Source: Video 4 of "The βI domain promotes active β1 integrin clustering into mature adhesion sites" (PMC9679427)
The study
The authors add antibodies against the active form of β1 integrin, a receptor for the extracellular matrix, to living primary human endothelial cells from umbilical cord veins. Each antibody binds a different part of the integrin's extracellular region. They study how integrin shape, clustering and uptake relate to adhesion to the matrix.

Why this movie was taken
Tensin 1 is a cytoskeletal protein that links β1 integrins to actin and marks fibrillar adhesions. Here cells were transfected with EGFP-tensin 1 (green; colour inferred from the tag, as the caption does not name it) to raise its level. Antibody 12G10, which binds the βI domain of active β1 integrin and carries Alexa Fluor 647 (red), was added to the medium at 10 µg/ml. A companion movie shows control cells given the same antibody. Live confocal time-lapse, single merged panel; yellow means green and red overlap. The printed clock runs from 00:00 to 10:24, read as minutes:seconds, about 5 s per frame. Scale bar 20 µm.

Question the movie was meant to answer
In cells with extra tensin 1, where does the antibody bind over time, and what, if anything, happens to the tensin 1 structures?

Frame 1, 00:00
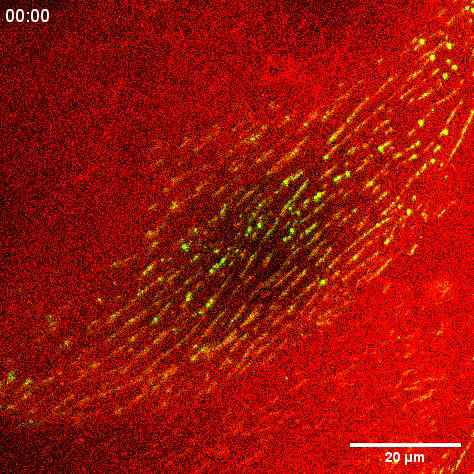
This human endothelial cell grips its matrix through β1 integrins, which switch between a bent, inactive shape and an extended, active one. In other work, tensin 1 binds the β1 cytoplasmic tail and ties it to actin; as actomyosin draws ligand-bound α5β1 inward from peripheral focal adhesions, long fibrillar adhesions form beneath the cell body and help assemble fibronectin into fibrils. 12G10 recognises the active βI domain, and in other studies it also stabilises that shape. A bivalent antibody could cross-link receptors too, so the probe may disturb what it reports.

At clock zero the cell holds an extensive adhesion system: EGFP-tensin 1 forms many slender, parallel streaks along the cell's long axis, including under its centre, as expected of fibrillar adhesions pulled along aligned actin. Tensin 1 also sits in compact spots, which could be short adhesions or accumulations caused by overexpression. Antibody signal already lines many streaks, so some 12G10 has probably reached active integrin on the underside, although the free-antibody haze adds to the apparent overlap. That haze dims under the cell's middle, probably because the thick cell body excludes or slows antibody, and tensin 1 dominates there. The experiment now asks whether antibody fills these central adhesions and whether tensin 1 stays in place.

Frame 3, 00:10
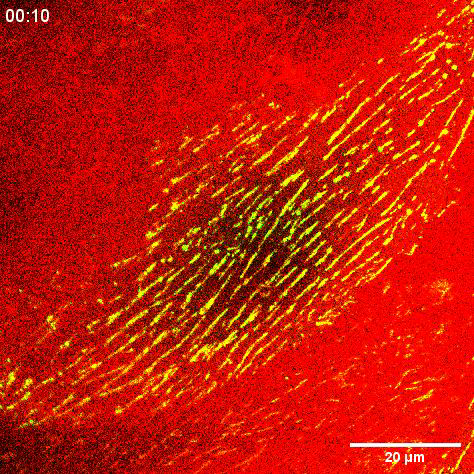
12G10 already sits on active β1 integrin along the cell's existing adhesions, and antibody and tensin 1 now overlap strongly along the same streaks, most completely toward the flanks and ends. A cluster under the thick cell middle stays tensin-dominated, as expected if antibody must diffuse through the narrow cleft beneath the cell, though fewer exposed 12G10 epitopes there would look the same.

The brighter overlap does not show antibody loading. Under the cell middle, tensin 1 contrast nearly doubles in these 10 s while antibody contrast on the same streaks gains only about a third, and the antibody haze brightens too. Sharper focus on the adhesion plane explains all of this; fresh binding would instead make antibody outpace tensin 1. Several round tensin 1 spots keep their brightness as the streaks sharpen and so lose prominence, suggesting that they lie slightly above the adhesion plane and are not short adhesions.

The streaks keep their positions and alignment, so the tensin 1 scaffold shows no early disruption. Fibrillar adhesions in other cells move only micrometres per hour, so ten seconds cannot test their stability. Fainter streaks in the adjacent area probably belong to a neighbour expressing less EGFP-tensin 1.

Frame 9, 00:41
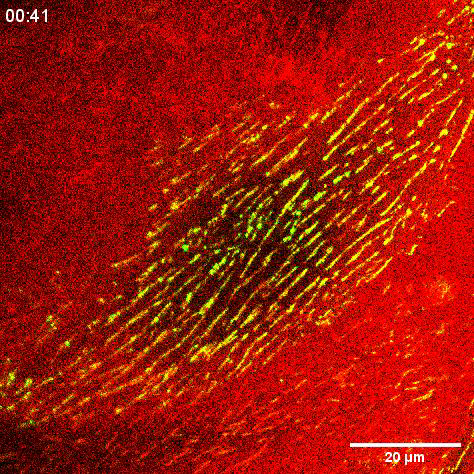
The adhesion system holds still while 12G10 stays on it: over these 31 s the tensin 1 streaks keep their positions, lengths and alignment, with no sliding or break-up. The antibody haze falls by roughly a sixth over both neighbours and by about a quarter under the cell middle, yet antibody contrast on the streaks holds or rises slightly, so much of that signal is probably bound to active β1 integrin and not just overlying haze. Mixing of the added antibody, slight focus drift or bleaching could each lower the haze; the flank tensin 1 streaks dim slightly too, which favours a focus or bleaching contribution over tensin 1 leaving.

Along the cell's lower border and under the weakly expressing neighbour, antibody-rich streaks stand out more clearly with little EGFP-tensin 1. Integrin there evidently binds 12G10 without much of the tagged protein, although lower haze also improves contrast. Beneath the cell middle, a cluster of short structures still looks tensin-dominated, but antibody gains slightly on the streaks while tensin 1 does not, so a little more 12G10 may be binding.

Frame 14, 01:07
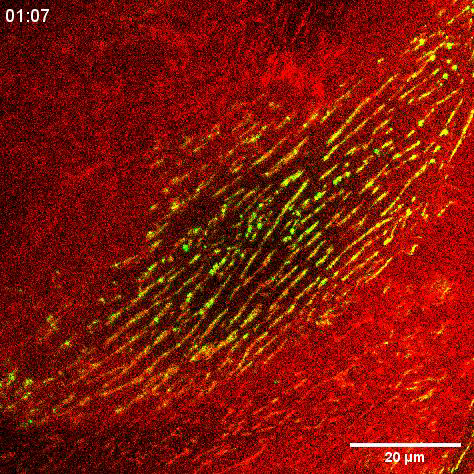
The adhesion system is still stable at 01:07: the tensin 1 streaks keep their positions, spacing and alignment through these 26 s, without sliding, shortening or breaking up. 12G10 remains along them while the surrounding haze falls by another fifth, equally beyond both flanks, strengthening the case that much of the streak signal is bound antibody. Fine antibody streaks with little EGFP-tensin 1 now also emerge beyond the upper flank, probably active β1 integrin under another neighbour.

The flank streaks look more antibody-dominated because their tensin 1 signal dims, gradually and without a change in pattern. Bleaching or slight defocus explains this more simply than tensin 1 release, especially as the streaks widen slightly and several round tensin 1 spots toward the cell's upper end stand out again. Their return as streaks and haze dim reverses the early change, so focus drift is likely. Beneath the cell middle, antibody on the streaks holds steady while tensin 1 dims, so the shift toward overlap there does not by itself show further filling.

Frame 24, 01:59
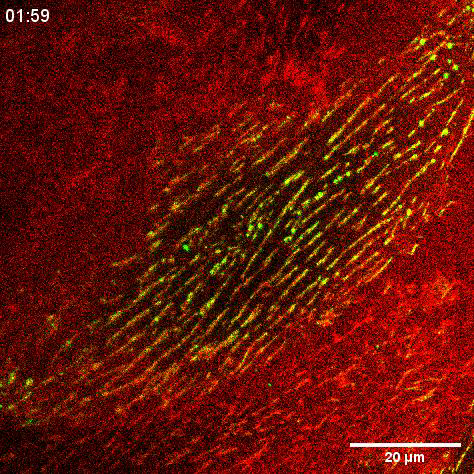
The tensin 1 scaffold stays put for another 52 s: its streaks keep their positions, lengths and parallel alignment, so 12G10 has not visibly caused sliding or break-up. As the antibody haze keeps falling, slender 12G10 streaks with little EGFP-tensin 1 stand out more sharply under the lower neighbour. They emerge gradually in fixed places, which suits existing β1 adhesions unmasked by lower background, perhaps with slow further binding, better than new adhesion assembly.

Beneath the cell middle, several short streaks shift from tensin-dominated toward overlap. Antibody may at last be reaching integrin there, but tensin 1 also dims across the cell, and bleaching or defocus would shift the balance the same way, so filling remains unproven.

One small tensin 1 cluster beneath the lower neighbour creeps between 1 and 2 µm while the structures beside it stay still. It is probably not an anchored adhesion; a vesicle-associated or free cluster is possible, but one spot cannot show 12G10-driven uptake.

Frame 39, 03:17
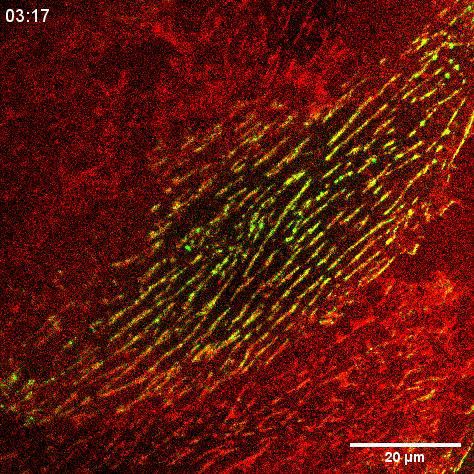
The adhesion scaffold still holds under 12G10: over these 78 s the tensin 1 streaks keep their spacing and alignment, with no coordinated sliding or break-up. Their brightness recovers partway through, then slips back, without a change in pattern. That reversal weakens my earlier emphasis on bleaching and favours small focus changes; tensin 1 release is also unlikely.

As the antibody haze thins, streaks under both neighbours stand out in fixed places, consistent with 12G10 bound to existing active β1 adhesions. Beneath the cell middle, antibody now accompanies tensin 1 on most streaks, and the central cluster carries nearly as much antibody per tensin 1 as the streaks beside it. Antibody therefore reaches integrin under the thick cell body, although a few compact spots remain tensin-dominated.

Small tensin 1 spots in that central region rearrange while nearby streaks stay put. A tensin-only spot between the middle and the cell's upper end has also crept steadily toward the middle, by roughly 2 µm since the early frames. These are probably a mobile or out-of-plane pool and not anchored adhesions, and without antibody on them they give no sign of antibody-driven uptake.

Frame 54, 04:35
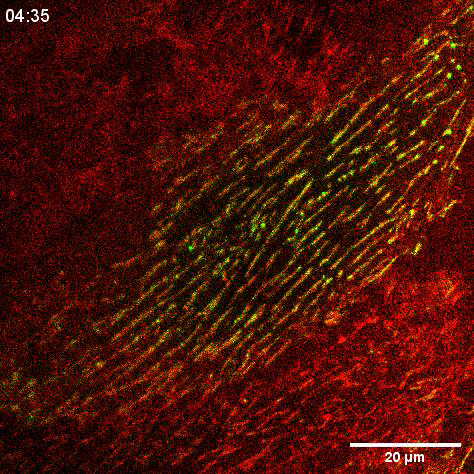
The adhesion scaffold holds, and the loss of streak signal mostly reports the image plane leaving the adhesions. Tensin 1 falls along many streaks, mainly after 03:43, while compact spots toward the cell's upper end keep nearly constant brightness and so stand out more. Streaks of both labels also grow slightly wider, in this cell and under the lower neighbour, as expected if focus rises off the adhesions toward spots that lie a little higher. Tensin 1 moving from streaks into spots is less likely, because the spots do not brighten. 12G10 fades more slowly than tensin 1, so the streaks shift toward antibody even under much of the cell middle; falling haze, tensin 1 bleaching or a little further binding could each contribute.

The streaks shift by about 0.3 µm, but all together and with the lower neighbour's antibody streaks. That is drift of the field, not adhesions sliding along actin; once it is removed, no streak moves by more than about 0.2 µm. Bound integrin under the neighbour is therefore not visibly dispersing either.

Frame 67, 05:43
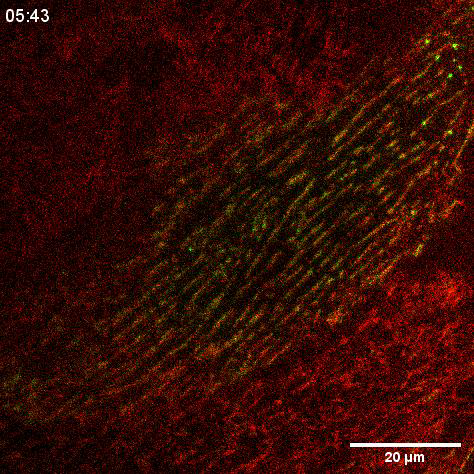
The adhesion scaffold remains in place, and nothing suggests tensin 1 moving from streaks into spots. Tensin 1 keeps fading along the streaks, fastest between about 04:50 and 05:12, yet many compact spots under the cell middle and lower flank fade with them. Only a few near the cell's upper end stay bright, without gaining signal.

12G10 dims and its streaks blur over the same period, including under the lower neighbour, which has little EGFP-tensin 1. Loss and broadening shared by receptor label and adaptor, in both cells, is most simply explained by focus drift, perhaps with some bleaching. Antibody dissociation or partial adhesion disassembly cannot be excluded from brightness alone, but the streaks keep their spacing and alignment, without collapsing or retracting together. The surviving upper spots probably lie slightly above the adhesion plane or hold dense tensin 1; they show no clear matching antibody accumulation that would suggest integrin uptake.

A faint, diffuse tensin 1 fringe along both flanks fades less than the streaks, so it now stands out beside them. It may be tensin 1 in thin cell margin, but the blur hides its form.

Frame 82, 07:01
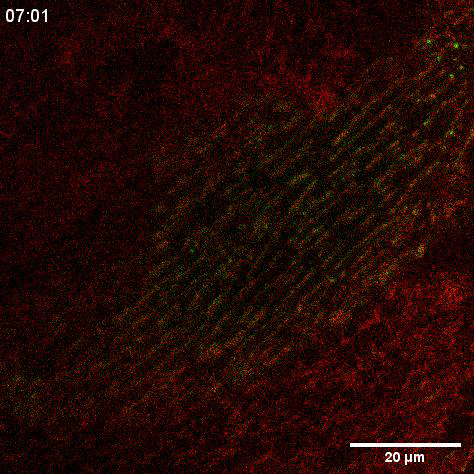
The cell's adhesions keep their layout under 12G10 for another 78 s, although both labels fade further. Tensin 1 and antibody still trace the same parallel tracks, and streaks and isolated spots move together by about 0.3 µm, along with the neighbour's streaks, which fits field drift better than adhesions sliding along actin.

The compact tensin 1 spots near the cell's upper end now dim as well, about a minute after the streaks did, so tensin 1 leaving streaks to feed spots gains no support. Structures lying slightly above the adhesions would fade in just this order as focus keeps rising. The streaks also go on widening as they fade, with only a brief pause around 06:24, so focus remains the main contributor; bleaching or slow loss of tensin 1 remains possible.

Under the lower neighbour, antibody streaks blur into diffuse signal, while a patch just beyond the upper flank stands out more. That patch may be antibody on membrane above the adhesions, but uptake is not shown.

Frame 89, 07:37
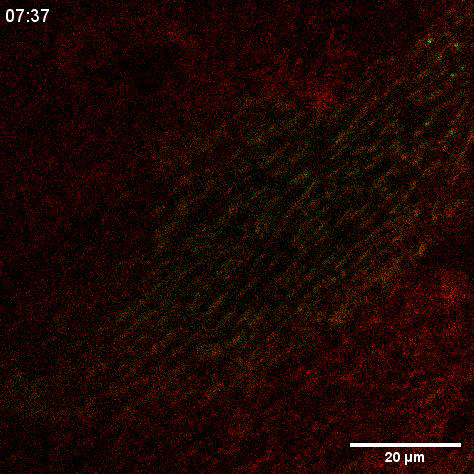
The adhesion scaffold persists under 12G10 with no visible remodelling. Tensin 1 and antibody still follow the same parallel tracks, but both grow fainter and less distinct, without a real recovery. Because receptor label and adaptor fade and blur together, and antibody also dims under the lower neighbour with little EGFP-tensin 1, focus drift, perhaps with bleaching, remains the simplest reading. Adhesions shedding both proteins in parallel would look similar, so at this signal level a slow loss cannot be ruled out.

The compact tensin 1 spots near the cell's upper end keep their places while dimming, and a lone spot toward the opposite end is lost into the noise, so no pool is visibly gaining what the streaks lose. The antibody patch beyond the upper flank stays fixed without growing or breaking into moving puncta. That suits surface-bound antibody, perhaps on raised membrane, and gives no support for uptake.

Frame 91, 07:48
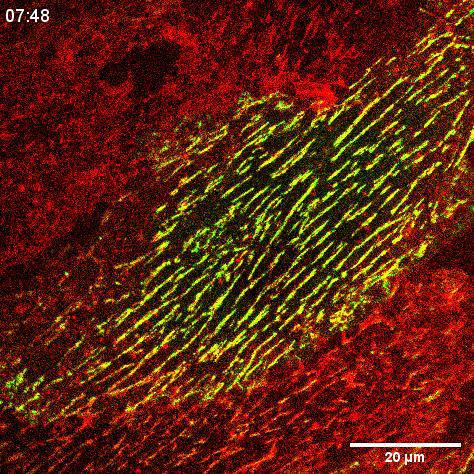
The adhesion scaffold was intact all along: tensin 1 and 12G10 return together along the same tracks within about 10 s, first faintly, then as the sharpest streaks so far. That is far too fast for cells to rebuild fibrillar adhesions, and bleached dye would not recover, so the long shared fading was mostly focus loss and I gave bleaching and loss of protein too much room. The jump reports refocusing, not new binding.

Something else differs: lacy, net-like tensin 1 now fringes both flanks of the cell, including a small loop at the lower border. Earlier views in good focus, up to about 03:33, showed mainly clean streaks there with only small irregular clusters. The fringe probably marks thin cell margin with small adhesions or ruffles. It may have formed while focus was lost, or this slightly different plane may reveal it.

Antibody overlaps tensin 1 along nearly all streaks, including most beneath the cell middle, so 12G10 does reach active β1 integrin there; only some short, irregular structures stay tensin-dominated. The compact upper-end spots give way to streaks, which again suggests that they lie slightly above this plane. The neighbour's antibody streaks also reappear. The patch beyond the upper flank sharpens too, weakening my raised-membrane idea. A few antibody-only dots beneath the middle could be internalised integrin, but one frame cannot show it.

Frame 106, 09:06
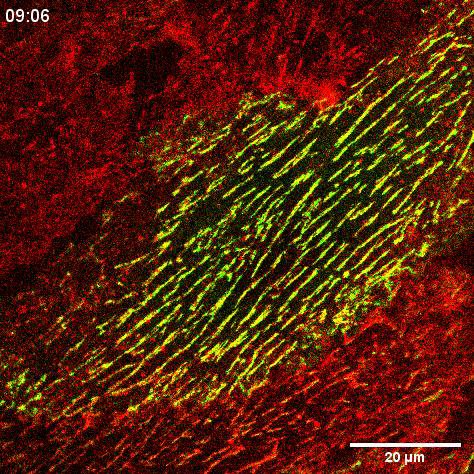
With the adhesion plane back in focus for a full 78 s, the cell gives its clearest test of stability so far, and the scaffold passes: tensin 1 streaks keep their spacing, lengths and alignment, and 12G10 stays along them, apart from a shared drift of 0.3 µm. Antibody bound to active β1 integrin is therefore not visibly dismantling these fibrillar adhesions or stripping off tensin 1. Antibody relative to tensin 1 also stays constant on the middle streaks, so binding there has levelled off.

The flanks are livelier. At the lower border, the tensin 1 loop around a darker gap widens as its outer rim advances steadily by about a micrometre, while nearby streaks stay put. Small, young adhesions turning over at a restless cell edge could do this, or a membrane ruffle carrying tensin 1; the movie cannot link it to antibody.

Beneath the cell middle, short tensin-rich structures still rearrange slightly. The antibody-only dots do not multiply and become less distinct, so they lend no support to integrin uptake.

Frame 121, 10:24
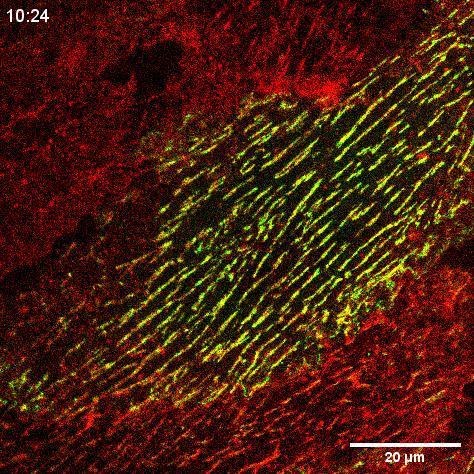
The cell ends with its fibrillar adhesions still anchored: over another 78 s, tensin 1 streaks keep their spacing and alignment with 12G10 along them, despite a dimming of about a tenth in both labels, without blurring, that probably reflects bleaching. Across ten minutes, antibody bound to active β1 integrin neither visibly dismantles this scaffold nor displaces tensin 1. Because much of the label was present at the start, the movie shows persistence better than binding kinetics.

Remodelling stays confined to small structures. At the lower border, the rim of the tensin 1 loop keeps advancing, by another half to one micrometre, and becomes more broken and spotted, while lacy tensin 1 farther along that edge rearranges beside immobile streaks. Local edge ruffling or turnover of young adhesions fits better than scaffold collapse. Beneath the middle, antibody-only dots form no growing pool, so visible uptake remains unsupported.

Extra tensin 1 may stabilise these adhesions. Control cells in the companion movie fill with bright antibody puncta over the same ten minutes, and no such build-up appears here, but the neighbour with little EGFP-tensin 1 also keeps antibody streaks with few puncta, so the difference cannot yet be credited to tensin 1.

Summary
Endothelial cells hold their matrix through active β1 integrin, which tensin 1 couples to actin. In other work, these receptors move inward under actomyosin tension and form long fibrillar adhesions beneath the cell body, where 12G10 and tensin 1 colocalise [PMC9462884, PMC10225744]. Here that system was assembled from the start: at 00:00 tensin 1 marked parallel streaks, and 12G10 already overlapped many of them despite free-antibody haze. The haze then fell over the whole field and the overlap became clearer, later beneath the cell middle than at the flanks. Antibody streaks with little EGFP-tensin 1 also appeared under neighbouring cells.

Both labels faded and blurred from about 03:43 to 07:37, then returned along the same tracks by 07:48. That is too fast for rebuilding, so focus loss was the main cause. From 07:48 to 10:24 the scaffold persisted, with antibody on nearly all streaks. The streaks shifted about 2 µm over the whole movie, together and with the neighbour's streaks, so this is field drift. The cell margin differed: lacy tensin 1 fringed both flanks by 07:48, where earlier focused views up to 03:33 showed mainly streaks, and a loop in this lace at the lower border advanced about 1.5 µm between 07:48 and 10:24.

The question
12G10 binds mainly along the tensin 1 fibrillar adhesions, at the flanks and ends from the start and beneath most of the cell middle within about three minutes, most clearly at 07:48. At matched tensin 1 brightness, antibody on the middle streaks is roughly a fifth to a third higher after the first minutes and flat from 07:48, so most binding came early and then levelled off. The streaks keep their layout: no collapse, directed sliding or visible loss of tensin 1 follows antibody addition. The movie answers this clearly for location and persistence over ten minutes, best at 01:07 and 07:48–10:24. It answers only partly for binding over time, because much label was present at 00:00 and haze and focus changed; 07:37 cannot be used for amounts.

Antibody uptake was not convincingly seen. In the companion control movie, bright antibody puncta multiply many-fold over ten minutes while fine antibody streaks become less prominent. Here antibody-only dots stay few and do not increase from 07:48. This fits extra tensin 1 holding labelled integrin in adhesions, but focal planes may differ and the control carries no tensin 1 marker, so cause is not shown.

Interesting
1. Lacy tensin 1 appears along both flanks, and at the lower border a loop advances and breaks into spots while adjacent streaks stay still. Tensin 1 may enter short-lived edge adhesions or ruffles. The loop's movement is clear; whether the lace formed during the focus loss or was revealed by refocusing is not. Imaging with paxillin and a membrane marker in TIRF with focus lock, with and without antibody, would separate these.

2. Some tensin 1 structures are mobile or antibody-poor. A tensin-only spot crept roughly 2 µm toward the cell middle by about 03:17, and a few short structures there stay tensin-dominated at 10:24, although the central patch as a whole carries only slightly less antibody per tensin 1 than nearby streaks. They may be vesicle-associated, inaccessible, or clusters caused by overexpression. Confidence is moderate. Staining fixed, permeabilised cells for total and active β1, and tagging endogenous tensin 1, would test this.

3. Neighbours with little EGFP-tensin 1 also keep antibody streaks in place, with few puncta. Endogenous tensin or a little of the tagged protein may suffice, or stability may not need tensin 1. The streaks are clear, but endogenous levels are unknown. Tensin 1 knockdown and rescue in mixed cultures, with focus lock and non-activating Fab fragments, would test this.

